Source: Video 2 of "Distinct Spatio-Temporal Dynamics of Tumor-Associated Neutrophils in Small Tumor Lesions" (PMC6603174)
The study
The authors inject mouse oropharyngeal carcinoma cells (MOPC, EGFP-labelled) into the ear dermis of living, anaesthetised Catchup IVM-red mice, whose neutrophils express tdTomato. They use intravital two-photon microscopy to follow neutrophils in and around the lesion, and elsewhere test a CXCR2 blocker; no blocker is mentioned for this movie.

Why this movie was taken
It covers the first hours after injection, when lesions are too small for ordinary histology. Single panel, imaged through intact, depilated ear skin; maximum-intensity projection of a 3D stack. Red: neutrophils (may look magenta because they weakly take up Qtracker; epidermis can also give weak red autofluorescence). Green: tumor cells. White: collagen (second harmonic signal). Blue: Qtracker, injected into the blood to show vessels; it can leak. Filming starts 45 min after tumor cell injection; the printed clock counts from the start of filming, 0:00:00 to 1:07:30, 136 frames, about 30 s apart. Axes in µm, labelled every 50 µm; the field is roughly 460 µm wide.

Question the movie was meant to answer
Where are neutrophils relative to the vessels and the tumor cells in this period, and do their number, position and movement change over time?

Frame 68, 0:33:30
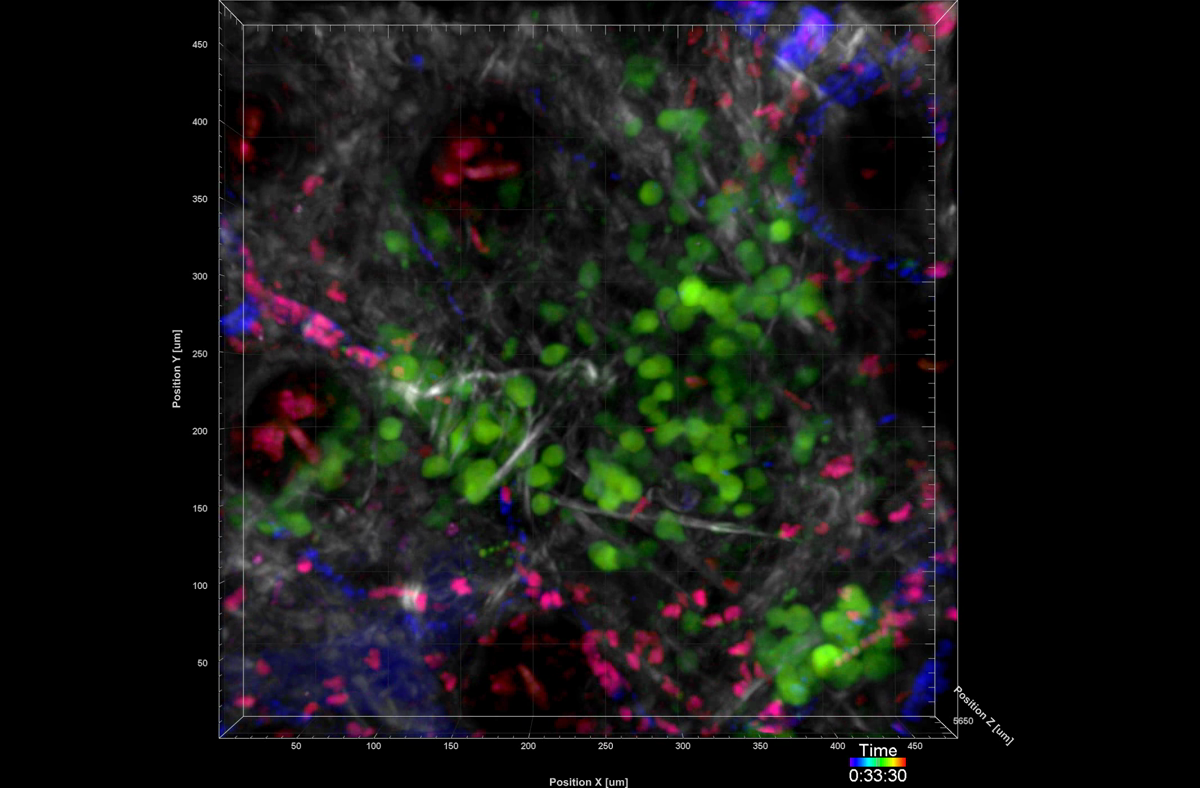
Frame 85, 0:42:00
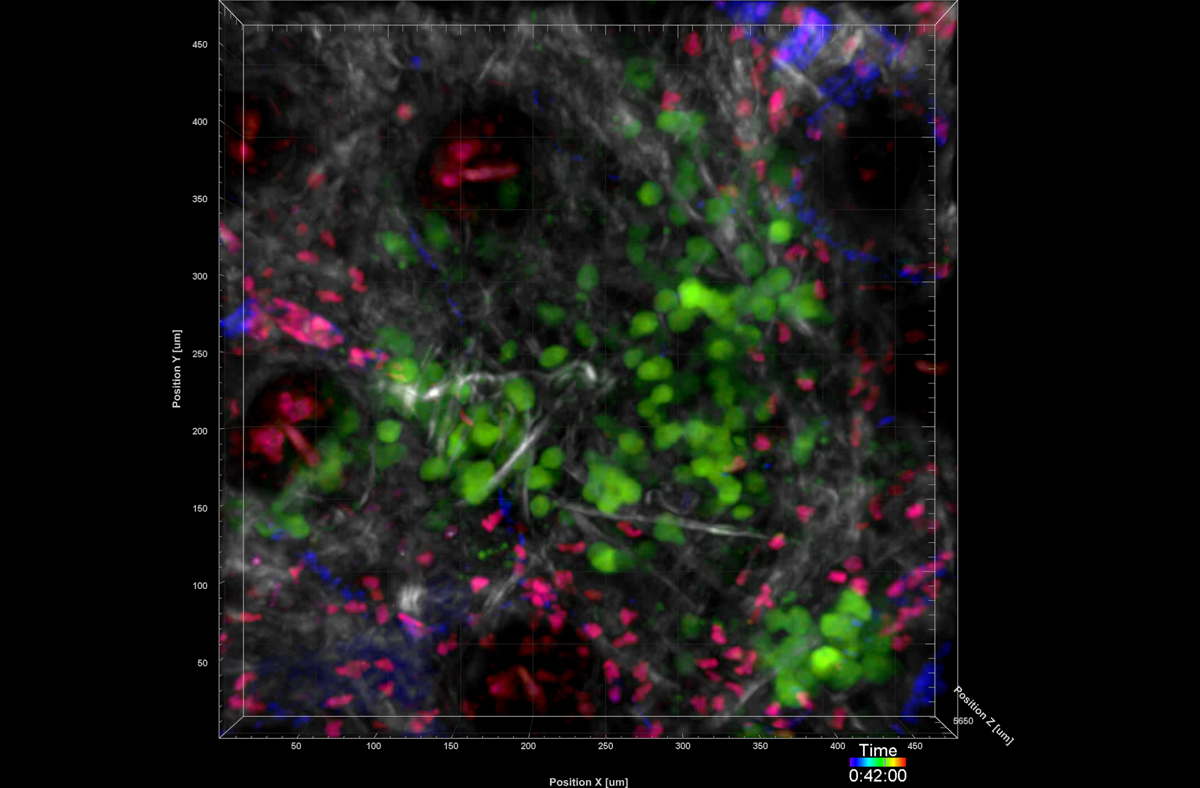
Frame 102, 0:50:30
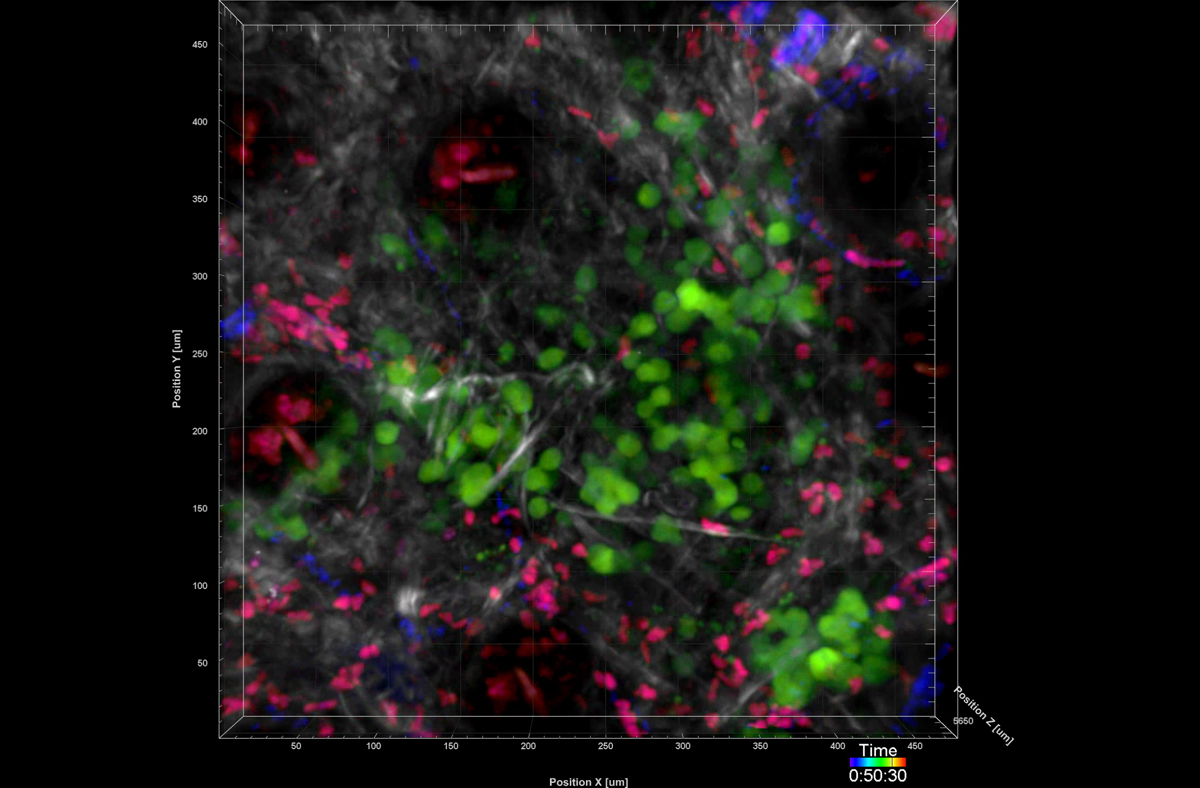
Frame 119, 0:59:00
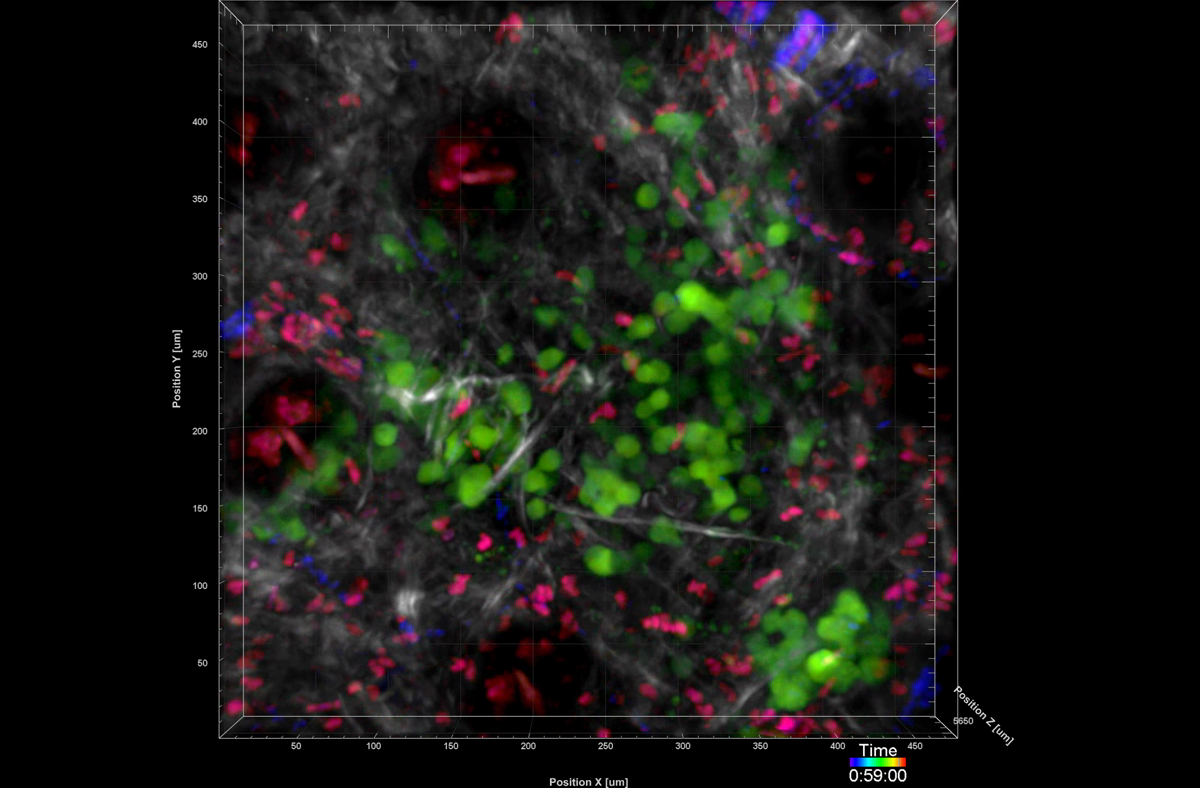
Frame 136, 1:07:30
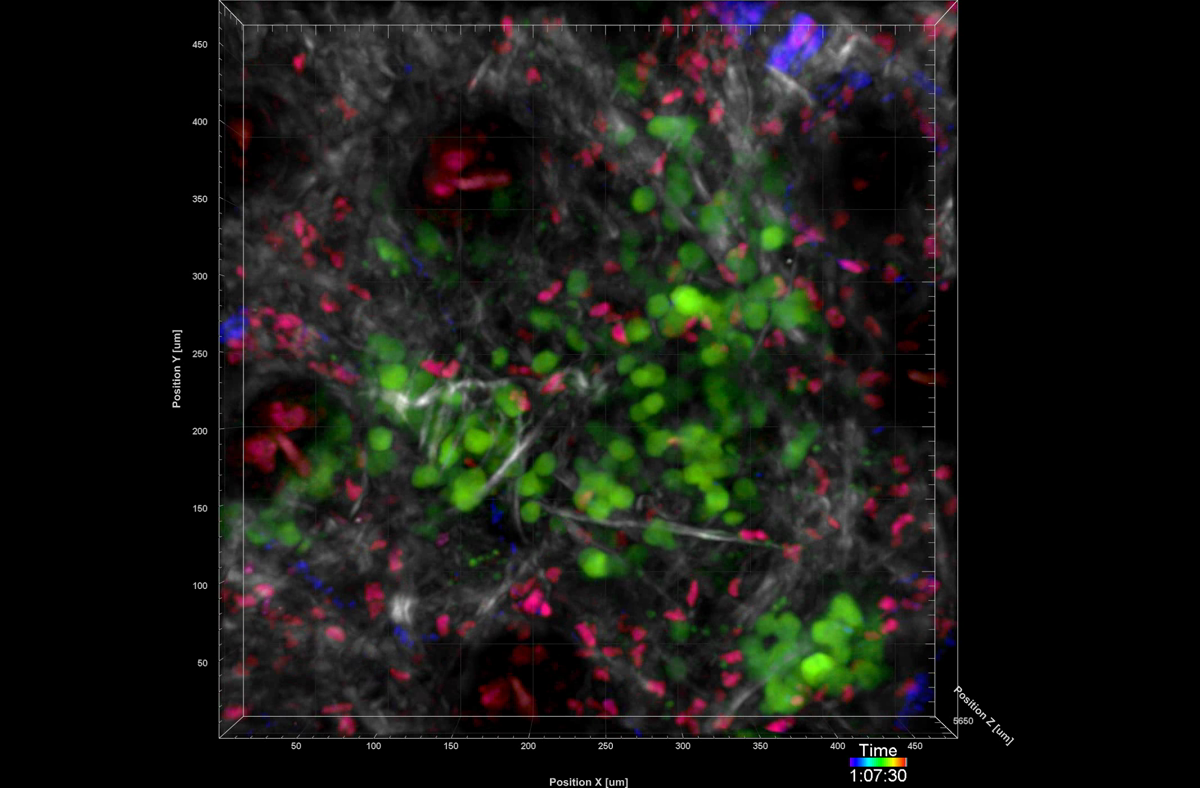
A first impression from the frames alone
Neutrophils occupy nearly the same small site in the tumor lobe again and again. The sampled frames show a dim neutrophil within roughly 10 µm of the same place around 0:32:30-0:42:00, one slightly lower around 0:48:00-0:50:30, and a brighter one back near the original place around 0:57:30-1:03:30. The notes treat these as separate visits. A repeated address in a lobe of many similar-looking carcinoma cells would point to a local attractor, such as one stressed or dying carcinoma cell, a pore where collagen fibres meet, or an adhesive patch. It may be one long-staying cell going in and out of the imaged depth, or chance convergence on an easy path. Either repeated return or long residence would qualify the picture of brief random probing.

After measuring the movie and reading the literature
Neutrophils file one-way along a line through tumor
The spot in the young tumor that neutrophils seemed to revisit is one point on a narrow fixed path, perhaps a small blood vessel, along which neutrophils pass in single file and in one direction at about 15 micrometres per minute.

What cannot be settled first: a projection does not show whether these neutrophils are inside a vessel, beside one, or at another depth than the tumor cells, and the vessel dye is missing from the middle of their path.

The first reader saw a neutrophil at nearly the same place in the left lobe again and again and proposed a local attractor: a stressed carcinoma cell, a pore, an adhesive patch. The recurrence is real; the address is not. After drift correction, red signal in frames 50-108 draws one thin line across the lobe, from a dye-filled vessel stub to the left vessel. The site is one point on it, visited no more than another point tested (6 onsets, 15% occupancy each). A line fitted to one half of the period captures 41 of 49 cell sightings in the other half within 5 µm, in 19% of the area.

Along the line, movement is one-way: 26 of 27 frame-to-frame steps in the lobe run from the stub toward the upper left, and none of 1,000 shuffles reaches 26. Speed is about 15 µm/min. Of seven early visits to the site, six carry on up-left within a minute or so; one stops at the edge and fades. Two cells can be followed from the stub past the site. So the early sightings are passing cells, not returns or a resident.

Some measurements pull the other way. A few cells pause briefly near 38-40 and 59 µm; 11 of 51 steps in the stub run opposite; automatic linking gave no usable transit count. After frame 108 the pattern loosens, with 30 of 64 sightings on the line. The bright cell at 0:57:30-1:03:30 is a separate, larger cell that arrives off the line and stays for about nine frames. Its stay is real, but one cell does not make an attractor.

I think the route is a small vessel (about 0.65): cells enter by the labelled stub, and twice a row of red spots filled that stub for a single frame, as flowing blood would do. That shows flow in the stub, not in the lobe. A track along the outside remains open. What sets the direction is untested.

The source paper, read in full with all three figures, does not report this path. Neutrophils crawling in skin capillaries are known near S. aureus (PMC4192594). What is left as new is the tumor setting and the one-way order, in one movie and none of three others opened. The useful caution is that some neutrophils that look intratumoral may still be in a vessel.

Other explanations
1. Perivascular or interstitial track (outside the vessel wall, along collagen, or a needle cleft). For: Qtracker gap, tissue-like speed, pauses. Against: entry through a labelled stub, narrowness. About 0.28.
2. Lymphatic. Nothing in the movie separates it. About 0.05.
3. Local attractor (the first reader's). Early visits against it: 6 of 7 move on, stays of 3 frames or less, equal visits elsewhere. For: short pauses at 38-40 µm, about 6-10 µm from the site, and the late bright cell's 9-frame stay. About 0.04; one cell cannot establish an attractor.
4. One long-staying cell moving in and out of depth. Against: separate arrivals that continue onward, and two cells followed past the site 2 to 3 frames apart. About 0.02.
5. Chance convergence. 0 of 1,000 shuffles reach the 26 one-way steps. About 0.01. The reader's 'easy path' wording is close to the answer, but not by chance.
6. Drift, duplicate frames. Drift corrected; no identical consecutive frames. Projection can still place the path above or below the tumor cells.

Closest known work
PMC4192594 (Harding 2014; opened) is nearest: elongated neutrophils crawl in skin capillaries under 10 µm wide near S. aureus beads, shown inside by 3D, often several per capillary, with poor perfusion and no emigration. Same: skin, thin path, elongated cells, several in one path. Differs: bacteria not carcinoma cells; back-and-forth not one-way; lumen shown there, inferred here. Left as new: only the setting (a carcinoma-cell lobe at about 1-1.7 h) and the one-way order, in one movie.
PMC6603174 (source; opened): same movie, path not described.
PMC3603207 and PMC6456621: search openings only, not opened; intraluminal crawling and extravasation hotspots.
No closer hit in five searches.

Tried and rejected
Greedy linking to count transits: rejected, tracks of 40 µm or more were 4 up-left and 4 opposite, shuffle mean 3.1; the opposite ones run at about 18-20 µm/min and are likely aliasing between followers. Replaced by nearest-step counts with 1,000 shuffles. The 42-of-49 figure used a line drawn from the same data; replaced by the held-out 41 of 49. In frames 109-136 only 30 of 64 lobe blobs lie within 5 µm of the line: other cells, including the bright one, then enter off the path, so the claim is limited to frames 53-108. Qtracker as proof of a lumen: negative at about 66-102 µm. Kymographs 25 px to either side show no parallel streaks in the lobe. First raw-trace script ran out of memory.

